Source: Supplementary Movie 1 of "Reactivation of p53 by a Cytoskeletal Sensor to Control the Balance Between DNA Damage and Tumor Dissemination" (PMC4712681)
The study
The authors use human melanoma cell lines on and in collagen, and tumours in mice, to ask how actomyosin contractility, oxidative stress and DNA damage responses relate to cell shape and migration. One protein they study is PIG3, a p53-induced oxido-reductase.

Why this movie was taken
It is the control of a pair. A375P cells, a human melanoma line described as less contractile than the related A375M2 line, stably carry a control shRNA and sit on atelopeptide bovine collagen I; the partner movie shows A375P cells with shRNA against PIG3. Single panel, time-lapse with a 10x objective. Green fluorescence is overlaid on a grey transmitted-light image; the legend does not say what the green is (possibly a GFP reporter carried with the shRNA). The printed clock, read as h:min:s, runs from 0 to 19 h, about 10 min between distinct frames; many frames in the file are repeats. Scale bar 20 µm.

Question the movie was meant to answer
What shapes do control cells take on collagen, and how do they change shape and move over time?

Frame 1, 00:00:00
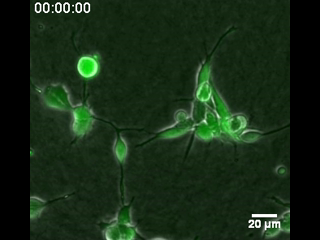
These A375P melanoma cells are working out shape on soft collagen I, where two forces compete. Actin and microtubules push out protrusions that hold the fibres through integrins, while Rho/ROCK-driven myosin II tightens the cortex and pulls the body in. In melanoma generally, high contractility favours rounded, blebbing amoeboid cells, and lower contractility favours elongated ones. PIG3, a p53 target whose oxidant production lowers Rho activity through ARHGAP5 in other melanoma work (PMC4905421), is intact here, so this control sets the baseline for shape and movement against which PIG3 knockdown will be judged.

At the start the population is mixed but leans elongated, as expected of a weakly contractile line. One spindle-shaped cell is stretched between two processes, the lower about 30–35 µm long and reaching a neighbouring group; its upper process forks. Several cells have gathered into a cluster that sends thin arms outward, with rounded cells or bodies sitting on and among the spindles. One bright cell stands apart, almost a sphere about 17 µm across, with a small bump on its surface and thin processes above and below it. It could be contractile and amoeboid, poorly spread, entering mitosis, or dying; later behaviour should tell. Its stronger signal partly reflects thickness, since the label, probably cytoplasmic GFP, fills whole cells. Whether touching processes are adhesive contacts or merely overlap is unclear.

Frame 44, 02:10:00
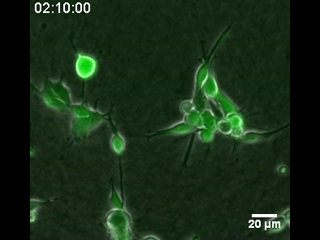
Protrusion and contraction are running side by side, so these control cells remodel their shape within tens of minutes yet travel little. The spindle-shaped cell withdraws the fork reaching toward the cluster, and its upper process becomes shorter and thicker with fresh small branches at its tip; its body shortens and shifts only about 4 µm that way. Probably it is testing several contacts and pulling along those that hold. The neighbour it faces spreads into a fan, consistent with actin-driven protrusion.

In the cluster, a rounded cell becomes a teardrop and slides from one spindle to the next. Below it, a cell that is round and bright at 30 min becomes two-lobed at 40 min and two smaller touching bodies by 50 min, very probably a division, although an overlapping neighbour emerging could look similar.

The bright cell standing apart draws to a point but neither divides nor fragments over two hours. A pointed outline with processes attached does not fit a mitotic sphere, and late apoptosis also becomes less likely.

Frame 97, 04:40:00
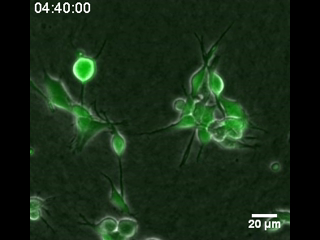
Division interrupts adhesion and migration in individual cells while their neighbours keep protruding. Below the spindle-shaped cell, a neighbour is already a sphere by 02:20 and becomes two touching bodies at 03:30, a clear division about 70 minutes after rounding. In other cells, mitotic rounding relies on actomyosin cortical tension and osmotic swelling (PMC7423972), so roundness here need not mean amoeboid migration. The daughters remain largely rounded an hour later. The similar split makes the earlier probable division in the cluster more credible.

Within the cluster, a cell loses its long outward arm between 03:10 and 03:20; that side then spreads with several short protrusions, probably as adhesions release and new ones form. Opposite it, another arm thins and lengthens by roughly 13 µm while its body stays near the group. The earlier fan was temporary: that neighbour narrows into pointed processes.

The bright cell set apart stays undivided and is now drop-shaped, tapering toward the thin process below it, while its bump becomes a bead. That shape points to a poorly spread but still tethered interphase cell rather than a mitotic one.

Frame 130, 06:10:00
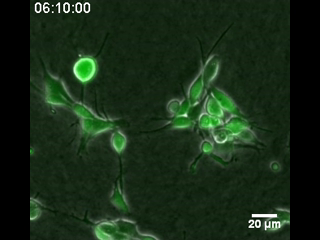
These cells are migrating mainly by sending out a process and then pulling the body into it, while division goes on inside the cluster. At the cluster's lower edge, a cell forks its leading process by about 05:20, and its rounded body then moves roughly 10 µm outward between the two branches, mostly after 05:50. The sequence suggests that new adhesions hold the branches while myosin II draws the body forward. A nearby long arm disappears in the same 20 minutes. On the opposite side, a dim cell fills its broadening process, and the teardrop cell slides about 17 µm along its neighbour, keeping its shape.

A flattened cell in the cluster's centre rounds up between 05:20 and 05:40 and has two lobes by 06:00, very probably cytokinesis. The daughters of the earlier division begin flattening by 05:10 and are now elongated, so their roundness was a passing mitotic state. The bright cell set apart behaves differently: after six hours it is undivided and still tapers toward its tether, as a poorly spread interphase cell would, while its bead shrinks to a speck.

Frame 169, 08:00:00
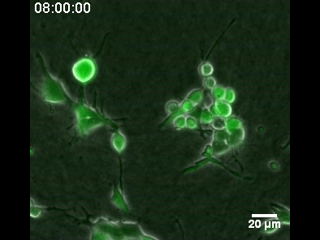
Cell division now dominates the cluster: four neighbours round up and then split within 50 minutes of each other. The outermost spindle becomes a sphere by 06:20 and two bodies at 07:30; the cell beside it rounds by 06:40 and divides by 07:10; two more are rounded at 07:40 and paired bodies at 08:00. Such close timing may mean these cells are recent relatives still cycling nearly in step, though chance is possible.

A long thin strand still runs outward past the outermost sphere. Before rounding it converged on the tip of the neighbouring spindle, so it is probably a retraction fibre left by that cell and does not show that the outermost one stays anchored. The pair facing the other group separates almost exactly along its parent's long axis, and the outermost pair within roughly 25–40° of it. In other cells, adhesion geometry through retraction fibres (PMC4910015) or a cell-intrinsic cortical pattern (PMC7521479) can carry that axis into division.

Migration machinery still works in non-dividing cells: the forked cell extends its branches to span about 55 µm, and its body thins between them. Dim neighbours lose their outward arms by 08:00 and form a smooth, rounded edge, from contraction or mitotic entry. The bright cell set apart remains tapered and undivided.

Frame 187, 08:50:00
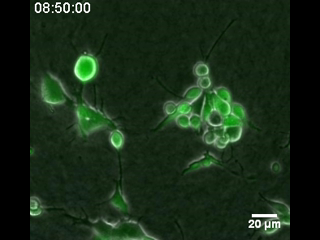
The cluster is moving from division back to spreading. Its cells regrow processes, and one more probably divides. The dim cell at the lower edge becomes a sphere by 08:30, leaving thin strands on the collagen, probably retraction fibres, and small touching bodies replace it by 08:40. So mitotic rounding probably helped make the smooth edge seen before, though crowding obscures the count.

Around it, an oval cell extends a thin process over 20 µm long by 08:30 and nearly 30 µm by 08:50, and another reaches outward from the opposite edge by 08:40, probably driven by actin and microtubules. One recent daughter slides roughly 14 µm along the cluster's margin, and a central cell stretches into a spindle. The outermost daughters stay round.

The forked cell parts from the cluster and gathers its body along one branch while the other thins, suggesting that one set of adhesions is winning. Away from the cluster, a spindle cell loses its long upper process between 08:40 and 08:50, a fast release. The bright cell set apart is still undivided and tethered.

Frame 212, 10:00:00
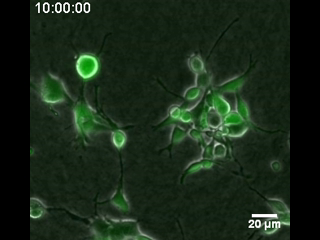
The cluster is opening up as recently divided cells leave mitotic roundness and regain adhesive, polarised shapes. At its margin, one of two paired round bodies, probably sisters, flattens by 09:20 and has a forked process by 10:00, while its partner stays rounder until at least 09:30. Sisters therefore need not respread together. The outermost daughters are slower: only the inner one has clearly flattened by 09:50, more than two hours after dividing. Respreading probably requires mitotic cortical tension to fall and integrin adhesions to rebuild before actin can push the edge outward.

On the opposite side, an oval cell fans out by 09:10, narrows into a triangle, then sends a long, branched process outward by 09:50; its neighbour becomes a spindle. A nearby thin process lengthens by roughly 20 µm. At the lower edge, small round bodies move outward and one spreads beside the forked cell, probably using the collagen already crossed by thin strands. The bright cell set apart remains undivided after ten hours and still tapers toward its lower tether, which fits a poorly spread interphase cell and argues against prolonged mitotic arrest.

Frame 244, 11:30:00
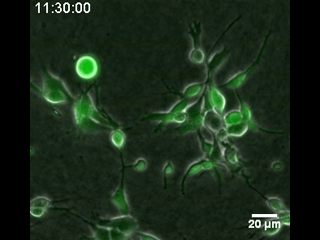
The cluster is now dispersing because recently divided cells can again pull themselves along the collagen. The respread daughter that had forked at the margin lengthens both branches by 10:30, narrows to a strand and leaves the group by 10:50–11:00. Its material gathers into two swellings, one on each branch, which are still linked at 11:00 and separate by 11:20, one having travelled roughly 40 µm by 11:30. It does not round up first, so ordinary mitosis is unlikely; opposing traction may have torn one cell apart, as happens in other motile cells, or two overlapping cells may have looked like one.

At the apex, the slower outermost daughter starts a thin process by about 10:20, nearly three hours after dividing. The process branches at its tip while the body stays round and moves a few micrometres outward; its sister spreads obliquely away.

The bright cell set apart loses its taper and upper processes and is a perfect sphere by 10:30. After ten hours as a tethered, tapered cell, this abrupt rounding suggests mitotic entry, though simple loss of anchorage or early death remains possible.

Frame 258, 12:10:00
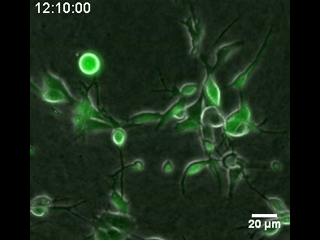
Respreading and migration continue, and the apical daughter shows how abruptly shape can switch. Its body shrinks only slightly until 12:00, then by 12:10 has almost emptied into its forked process, more than four hours after dividing. New adhesions probably held the fork first, and the remaining rounded cortex then gave way. Within the bright pair, one rounded cell flattens by 11:50 while its partner stays curved.

At the cluster's edge facing the other group, a cell's body fills its leading arm as the tip advances about 14 µm, nearly bridging the two groups. At the lower edge, a dim cell rounds by 11:50, and a spreading body appears below it; division or an emerging neighbour is possible.

The two small bodies from the stretched cell behave differently: one lengthens its process, the other loses its tail after 12:00. Even if fragments, they probably retain a working cytoskeleton. The bright sphere drifts about 4 µm with its speck, consistent with weak anchorage.

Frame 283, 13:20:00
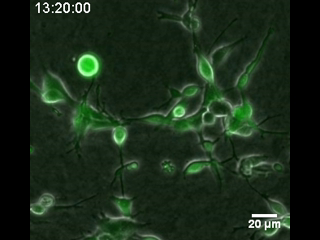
One small body now appears to be dying while its neighbours keep migrating. The tailless member of the pair from the stretched cell rounds by 12:20, starts blebbing by 13:00 and is a ragged rosette of beads by 13:20. This suggests apoptosis, or the collapse of a fragment without a nucleus. Its partner still carries a curved process.

The cluster's leading arm meets the processes of the opposite group by about 12:40 and stays joined to them, so the two groups are now bridged, by adhesion or overlap. Toward the apex, a spindle cell shifts about 18 µm along its leading process, and the apical daughter gathers its body roughly 14 µm farther out while sending a new branched arm sideways. At the lower edge, a dim cell loses its downward arm between 12:50 and 13:00, then moves outward along the thin strands, consistent with adhesion release and traction elsewhere.

In the bright pair, the curved partner rounds tightly by 12:50 without dividing; mitotic entry, contraction or death is possible. The bright cell set apart stays perfectly round, and a faint oblique band crosses it from 13:00, possibly its aligned chromosomes, as mitosis would predict.

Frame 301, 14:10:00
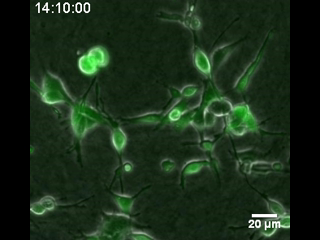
The bright cell set apart has divided, showing that it is a living, cycling cell. It swells slightly, from about 17 to 19 µm, then between 14:00 and 14:10 becomes two overlapping, similar-sized round bodies of roughly 14 µm, about what splitting its volume predicts. It probably spent ten hours as a poorly spread interphase cell and entered mitosis around its perfect rounding near 10:20. Nearly four hours then pass before it splits, against about 70 minutes or less in neighbours whose rounding was seen, so its mitosis was probably delayed. Anaphase and furrow ingression fit within one frame gap.

The other small body from the stretched cell rounds up at its process by 13:50, while its beaded partner collapses into a compact lump, so both now seem to be failing. A bright bead also appears in the apical daughter's outward process from 13:30.

Elsewhere protrusion continues: the cell at the cluster's lower edge grows a hooked process of about 15 µm, and the triangular cell near the bottom group extends a new arm. A rounded bright cell at the cluster's outer side turns angular by 14:10, probably respreading.

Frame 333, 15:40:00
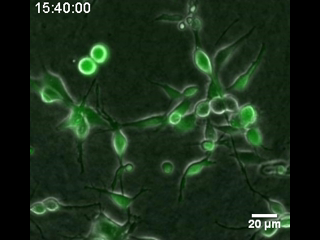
The late-dividing pair have pulled apart to adjoining spheres but not respread, so division has not restored adhesion. The overlapping daughters lie side by side by 14:50, and their centres move from about 9 to 13 µm apart. One was probably lying partly over the other after a tilted division and settled beside it. Ninety minutes after splitting both remain smooth and round, consistent with inherited weak anchorage; whether the last bridge between them has been cut cannot be seen.

In the cluster's centre, a large, weakly labelled oval cell gains a dividing line from about 14:40 and is two rounded bodies by 15:30. This may be a slow division or two overlapping cells sliding apart. Its elongated neighbour rounds up after 15:20, from either contraction or mitotic entry. At the outer side, an oval cell draws away from a bright round one and loses its long arm late on. The bright cell has not become smaller, so the oval is more likely a flattened neighbour contracting than a daughter.

Elsewhere, the triangular cell extends an arm by roughly 18 µm, and the hooked cell lengthens its downward process while another branch disappears, suggesting competition between adhesions. The apical daughter begins to bead at its branch point by 15:30, an early sign of breakdown. The collapsed lump becomes a smooth sphere and retains signal, so its membrane has probably not ruptured.

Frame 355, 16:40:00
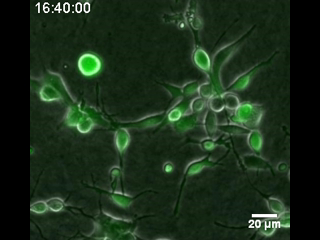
The division of the bright cell set apart fails late: its two daughters become one body again. The spheres press together by 16:00, share a peanut-shaped outline by 16:10 and form a single body of about 18 µm by 16:20–16:30. Two 14 µm spheres pooling their volume should give that size, which argues against one simply lying over the other. Probably an unsevered cytoplasmic bridge reopened and cortical tension rounded the product, leaving a binucleate, tetraploid cell; true cell fusion is less likely. In other cells, loss of adhesion halts abscission, and traction between sisters can complete it, although furrows that have reached a late stage usually do not regress (PMC5823655).

In the cluster's centre, the cell that rounded earlier becomes two bodies around 16:00, supporting mitotic entry. In the opposite group, a cell loses its downward arm by 16:30 and rounds up, from contraction or mitosis. The hooked cell extends its process by roughly 11 µm.

At the apex, the sideways arm of the slow daughter collapses into beads between 16:30 and 16:40 while its dim round body persists, suggesting that this cell is degenerating. The smooth lump shrinks and brightens, again favouring death.

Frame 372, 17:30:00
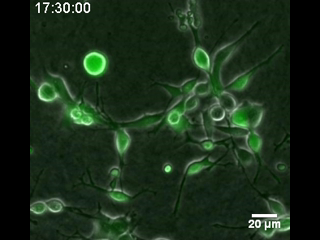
Division is now under way in the group opposite the cluster. The rounded cell there, probably the one that lost its downward arm, splits into two bodies between 17:00 and 17:10, so mitosis explains that rounding better than contraction alone. The products shift onto their flattened neighbour and look lumpy by 17:30; this may be cortical blebbing after cytokinesis, though early apoptosis is possible. An angular cell nearby rounds into a sphere of about 14 µm, from mitotic entry or contraction.

In the cluster, divided cells are leaving roundness at different rates. One central round cell slides about 8 µm past its partner, which becomes teardrop-shaped, while two neighbouring cells elongate. At the outer side, a bright rounded cell flattens by 17:00, suggesting renewed adhesion.

At the apex, fragmentation spreads from the beaded arm to the cell itself: the slow daughter's dim round body loses its outline between 17:10 and 17:30, leaving a group of beads, so the whole cell is probably dying. The rejoined cell remains a single sphere and drifts about 4 µm, supporting failed cytokinesis and weak anchorage.

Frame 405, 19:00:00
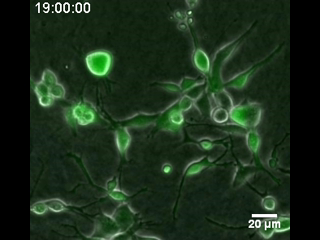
Division sweeps through the group opposite the cluster, while the rejoined cell at last regains polarity. The sphere in that group splits by 17:40, confirming that it had rounded for mitosis. Its elongated neighbour withdraws and rounds by 18:10, then becomes two bodies by 18:30, leaving four rounded cells together. The lumpy division products nearby show three or four lobes from 17:40 onward; such lasting irregularity could be blebbing, apoptosis or added cells.

The rejoined cell loses its spherical outline from about 18:10, flattening on one side and tapering toward thin processes, probably as adhesions or cortical tension become asymmetric. So its weak anchorage was not permanent, and failed cytokinesis has not yet killed it.

In the cluster, central round cells spread into angular shapes, though one stays spherical. The apical daughter is now only separate bright droplets, as expected of a dead, fragmented cell, while the spindle cell behind it stays intact. Over 19 hours, these control cells mostly alternate between elongated, protrusive interphase and mitotic rounding.

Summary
These melanoma cells cycle between a protrusive, adherent interphase and a contractile, rounded mitosis. In interphase, a process reaches out and holds the collagen, then the body is pulled into it, presumably by actin-driven protrusion, integrin adhesion and myosin II contraction. This is clear at the cluster's edge around 06:00 and at the apex by 12:10.

Between 06:20 and 08:00, four cluster cells rounded and divided, splitting within 50 minutes of each other. Their daughters respread at different rates, some within about two hours and one after more than four, and the compact group opened into a branching network by 11:30 that bridged to the opposite group by 12:40. A later wave divided cells in that opposite group from 17:00 to 18:30.

The bright cell set apart stayed tapered and tethered for ten hours, rounded near 10:20 and divided at 14:10, but its daughters rejoined by 16:30 and the single body became angular by 19:00. The slow apical daughter beaded from 15:30 and fragmented by 17:30, and a small body near the cluster blebbed and shrank; both were probably dying. Molecular activity was not imaged, so the force-generating mechanisms are inferred.

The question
Control cells are mostly spindle-shaped, forked or triangular, with thin branched processes (00:00, 11:30, 15:40, 19:00). Many rounded cells are dividing or newly divided (08:00), though some stay round for hours without visible division, so roundness alone does not identify amoeboid movement. Shape changes within 10–30 minutes, but travel is usually short, about 10–20 µm per episode; one spindle cell stays nearly in place for 19 hours. Sustained rounded, blebbing migration is not evident.

In the partner movie, by contrast, nearly all PIG3-knockdown cells start rounded and most remain rounded or lumpy, with only a few spindles. That fits work in which oxidants made by PIG3 lower Rho activity in melanoma (PMC4905421). Still, this is one field per condition, at different crowding and without cell tracks, so it cannot give population fractions or speeds, or prove the mechanism.

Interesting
First, the bright cell took nearly four hours from rounding to splitting, against about 70 minutes or less in neighbours, and its daughters rejoined after two hours (14:10–16:30). This suggests a troubled mitosis with failed abscission and a binucleate, tetraploid cell. I am fairly confident that they rejoined, less so of the mechanism. Labelled histone, membrane and midbody would separate failed abscission from cell fusion, and varying collagen adhesion would test whether weak traction contributes.

Second, four neighbours divided close together, and one pair separated almost exactly along its parent's long axis (08:00). Shared ancestry and memory of interphase shape could explain this; confidence is low for both. Lineage tracking with a FUCCI reporter would test synchrony, and cutting retraction fibres by laser before anaphase would separate adhesive memory from a cell-intrinsic one.

Third, a forked cell apparently pulled itself into two bodies without rounding (10:30–11:20), and both later rounded, one shrinking. Traction may have torn off a nucleus-free fragment. Confidence is low, because overlapping cells could mislead. Nuclear and membrane labels, a caspase reporter and myosin inhibition would test it.

